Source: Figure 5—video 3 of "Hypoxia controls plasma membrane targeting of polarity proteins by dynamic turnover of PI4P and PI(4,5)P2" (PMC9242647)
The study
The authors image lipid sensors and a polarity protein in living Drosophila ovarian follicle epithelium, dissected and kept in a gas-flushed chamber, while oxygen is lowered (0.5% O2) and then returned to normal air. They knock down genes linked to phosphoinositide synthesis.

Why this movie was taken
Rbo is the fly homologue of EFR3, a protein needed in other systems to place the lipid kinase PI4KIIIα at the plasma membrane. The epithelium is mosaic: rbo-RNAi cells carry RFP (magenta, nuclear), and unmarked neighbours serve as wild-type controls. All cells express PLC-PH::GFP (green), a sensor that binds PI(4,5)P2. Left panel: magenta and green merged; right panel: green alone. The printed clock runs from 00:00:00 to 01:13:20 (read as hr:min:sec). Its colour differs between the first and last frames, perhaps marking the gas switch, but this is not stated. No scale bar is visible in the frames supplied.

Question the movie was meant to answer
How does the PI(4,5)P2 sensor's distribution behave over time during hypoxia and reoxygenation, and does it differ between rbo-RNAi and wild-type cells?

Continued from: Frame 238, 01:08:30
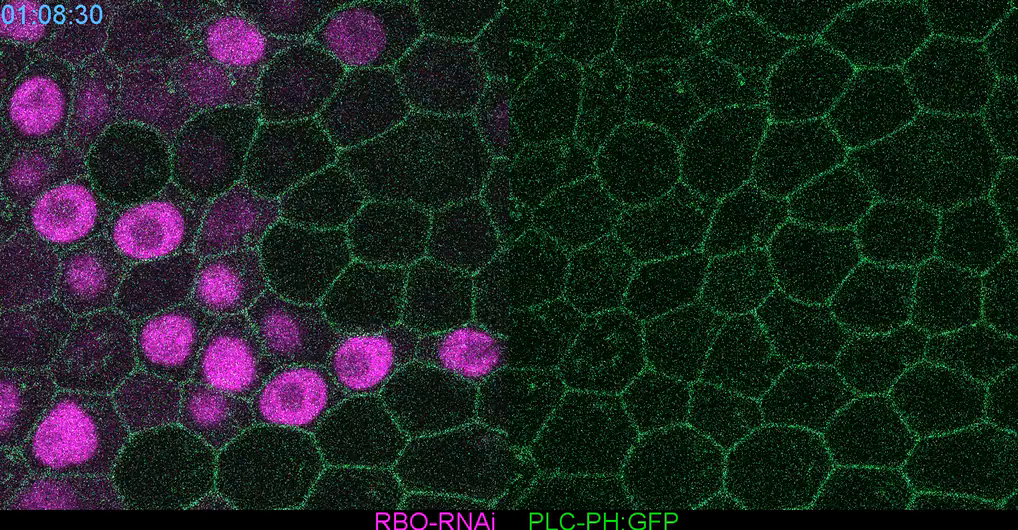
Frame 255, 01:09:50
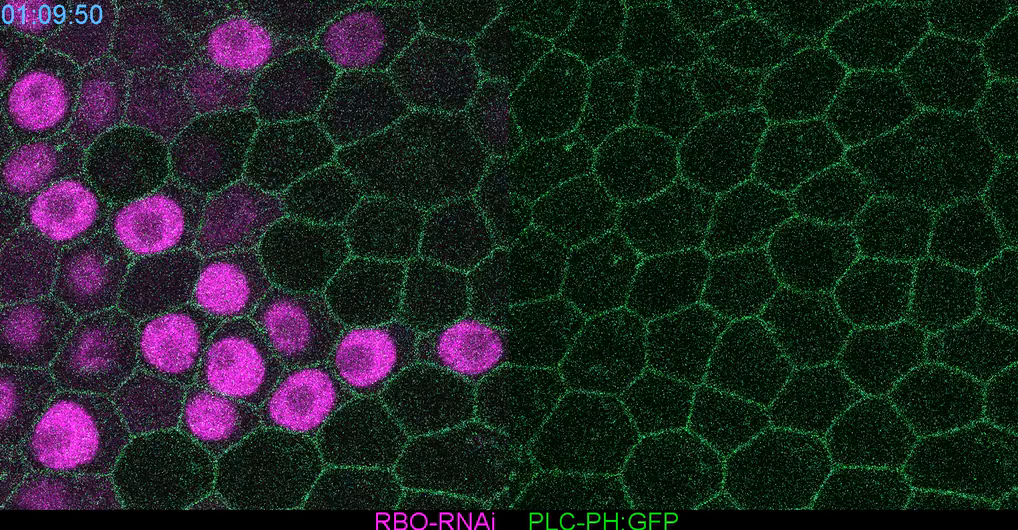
The rbo-RNAi cells are nearly finished refilling their plasma membranes with PI(4,5)P2, so the two genotypes are converging again. PLC-PH::GFP borders between knockdown cells rise from about three quarters to more than four fifths of control strength, most noticeably in the upper-left clone, where the grainy network becomes thin, continuous outlines around darker interiors. Control outlines keep the same brightness, as expected if their synthesis and removal had already rebalanced. This strengthens the view that losing Rbo mainly slows PI4P resupply: given several minutes of restored energy, residual Rbo or other routes probably bring the membrane back close to its resting state. Similar outlines need not mean equal lipid, because sensor abundance can limit the signal. Puncta are down to a few specks, including one beside a knockdown nucleus, consistent with a passing recovery stage.

The control cells meanwhile keep shrinking, from about a fifth to a tenth above their area before hypoxia, and knockdown cells widen, so the mechanical imbalance relaxes as the lipid difference closes. Several left-hand knockdown nuclei continue to emerge or enlarge, probably as this shape change moves them through focus, which may account for part of the border sharpening there.

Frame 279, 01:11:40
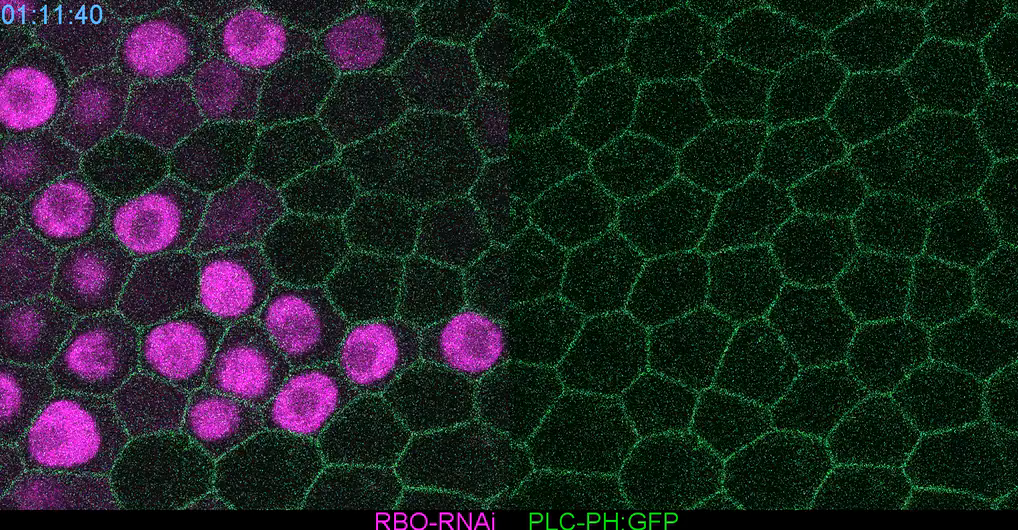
The epithelium approaches a steady state, with PI(4,5)P2 held at the plasma membranes of both genotypes. PLC-PH::GFP forms thin, continuous outlines between rbo-RNAi cells that now reach about nine tenths of the strength of those between controls, which do not clearly change. Synthesis therefore again nearly matches removal even with Rbo reduced, so the knockdown defect shows mainly when the pool must be rebuilt quickly. The last clear puncta in the left-hand knockdown cells fade, by about 01:11:00 to 01:11:20, while nearby borders persist. This fits a passing recovery stage, though focus could contribute.

The cells are also regaining their resting shapes. Controls in the thin row lose their rounded form, and control areas return from about a tenth above to within a few percent of those before hypoxia, as knockdown cells widen. One upper knockdown cell goes from RFP haze to a bright nucleus by about 01:10:40, while a nucleus further down the left side dims. Such opposite changes among neighbours point to nuclei moving through focus rather than renewed import or leakage, and support counting hazy cells as knockdown.

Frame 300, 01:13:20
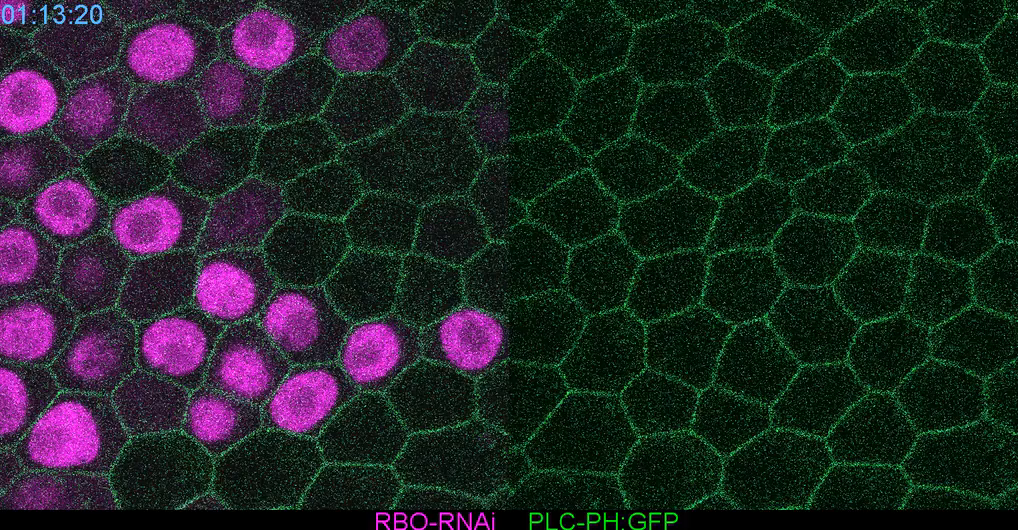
The epithelium ends the movie at a new steady state: rbo-RNAi and control cells both hold PI(4,5)P2 at the plasma membrane. PLC-PH::GFP outlines stay thin and continuous for these 100 seconds, interiors stay dark, and no puncta clearly return. Residual Rbo or other PI4P routes therefore probably meet the resting demand, as at the start. Across the movie, losing Rbo seems to bring the hypoxic collapse forward and delays the refill by several minutes, as expected if PI4KIIIα placement limits PI4P supply when energy changes. Kinase position and PI4P were not imaged, and one mosaic field cannot exclude off-target effects.

Two left-edge knockdown nuclei grow from faint to bright, mainly between 01:12:20 and 01:13:00, while two adjacent nuclei dim. The borders barely change, so nuclei probably move within their cells or the sheet tilts slightly. Tall lateral membranes could tolerate such movement, making focus a weaker explanation for the earlier border recovery.

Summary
Follicle cells hold PI(4,5)P2 at the plasma membrane by balancing ATP-dependent synthesis against removal. At rest, PLC-PH::GFP outlined rbo-RNAi and control cells alike. From about 7 minutes RFP leaked from knockdown nuclei, upper cells first, probably because falling ATP slowed nuclear import. Sensor outlines then faded, from about 14 minutes in knockdown cells and 18 in controls, falling to half strength at about 22 and 29 minutes. The sensor was diffuse everywhere from about 50 minutes until about an hour.

The clock changed colour at 01:00:00, probably marking air return, and recovery then spread upward. Controls rebuilt outlines between about 01:00:40 and 01:03:30. Knockdown cells regained nuclear RFP in the same regional order, but their sensor first collected in puncta; borders followed from about 01:03:40 in the lower clone to about 01:08 in the upper. Meanwhile controls swelled into the clone and then relaxed. By 01:13:20 both genotypes again had continuous outlines of equal strength. Rbo therefore seems dispensable at rest but needed for fast resupply, probably by placing PI4KIIIα, which was not imaged.

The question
The movie answers clearly that the sensor leaves the plasma membrane reversibly in both genotypes: outlines are strong at 00:00:00, absent at 00:58:00 and restored by 01:13:20. It also shows a difference in both phases. During collapse, knockdown borders reach half strength about seven minutes before control borders, and position in the tissue does not explain this. During recovery, at 01:02:20 lower controls have outlines while re-energised knockdown cells beside them have puncta, and the knockdown borders lag by roughly three to four minutes. One mosaic field, without oxygen, ATP or PI4P readings, cannot establish the mechanism. Off-target effects are not excluded, though PI4KIIIα-RNAi cells in another movie of the study show a similar delayed recovery.

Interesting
1. RFP leaves nuclei before outlines visibly fail, and returns before knockdown borders do. Nuclear import may be more sensitive to energy loss than PI(4,5)P2. The order is clear in knockdown cells; the cause is a guess. Test: image an ATP sensor with a nuclear-import reporter in both genotypes.

2. Sensor puncta appear transiently in recovering knockdown cells, region by region, and also in recovering PI4KIIIα-RNAi cells in another movie of the study. They could be internal membranes making PI(4,5)P2, or plasma-membrane patches. I am confident of the pattern, not the identity. Test: co-image PI4P sensors, organelle markers and a membrane dye, with a PH mutant that cannot bind the lipid.

3. During recovery most controls expand and many round up, to a median of about a quarter above their area before hypoxia by 01:06 to 01:07:20, while knockdown cells shrink by nearly a fifth; both relax by about 01:12. Controls may regain cortical tension or volume first, since PI(4,5)P2 supports the actin cortex in other cells. I am confident that the opposite changes are real, because a uniform focal shift would not sort by genotype, but not of the cause; a single plane cannot separate volume from shape. Test: image myosin and z-stacks, and laser-cut borders during recovery.

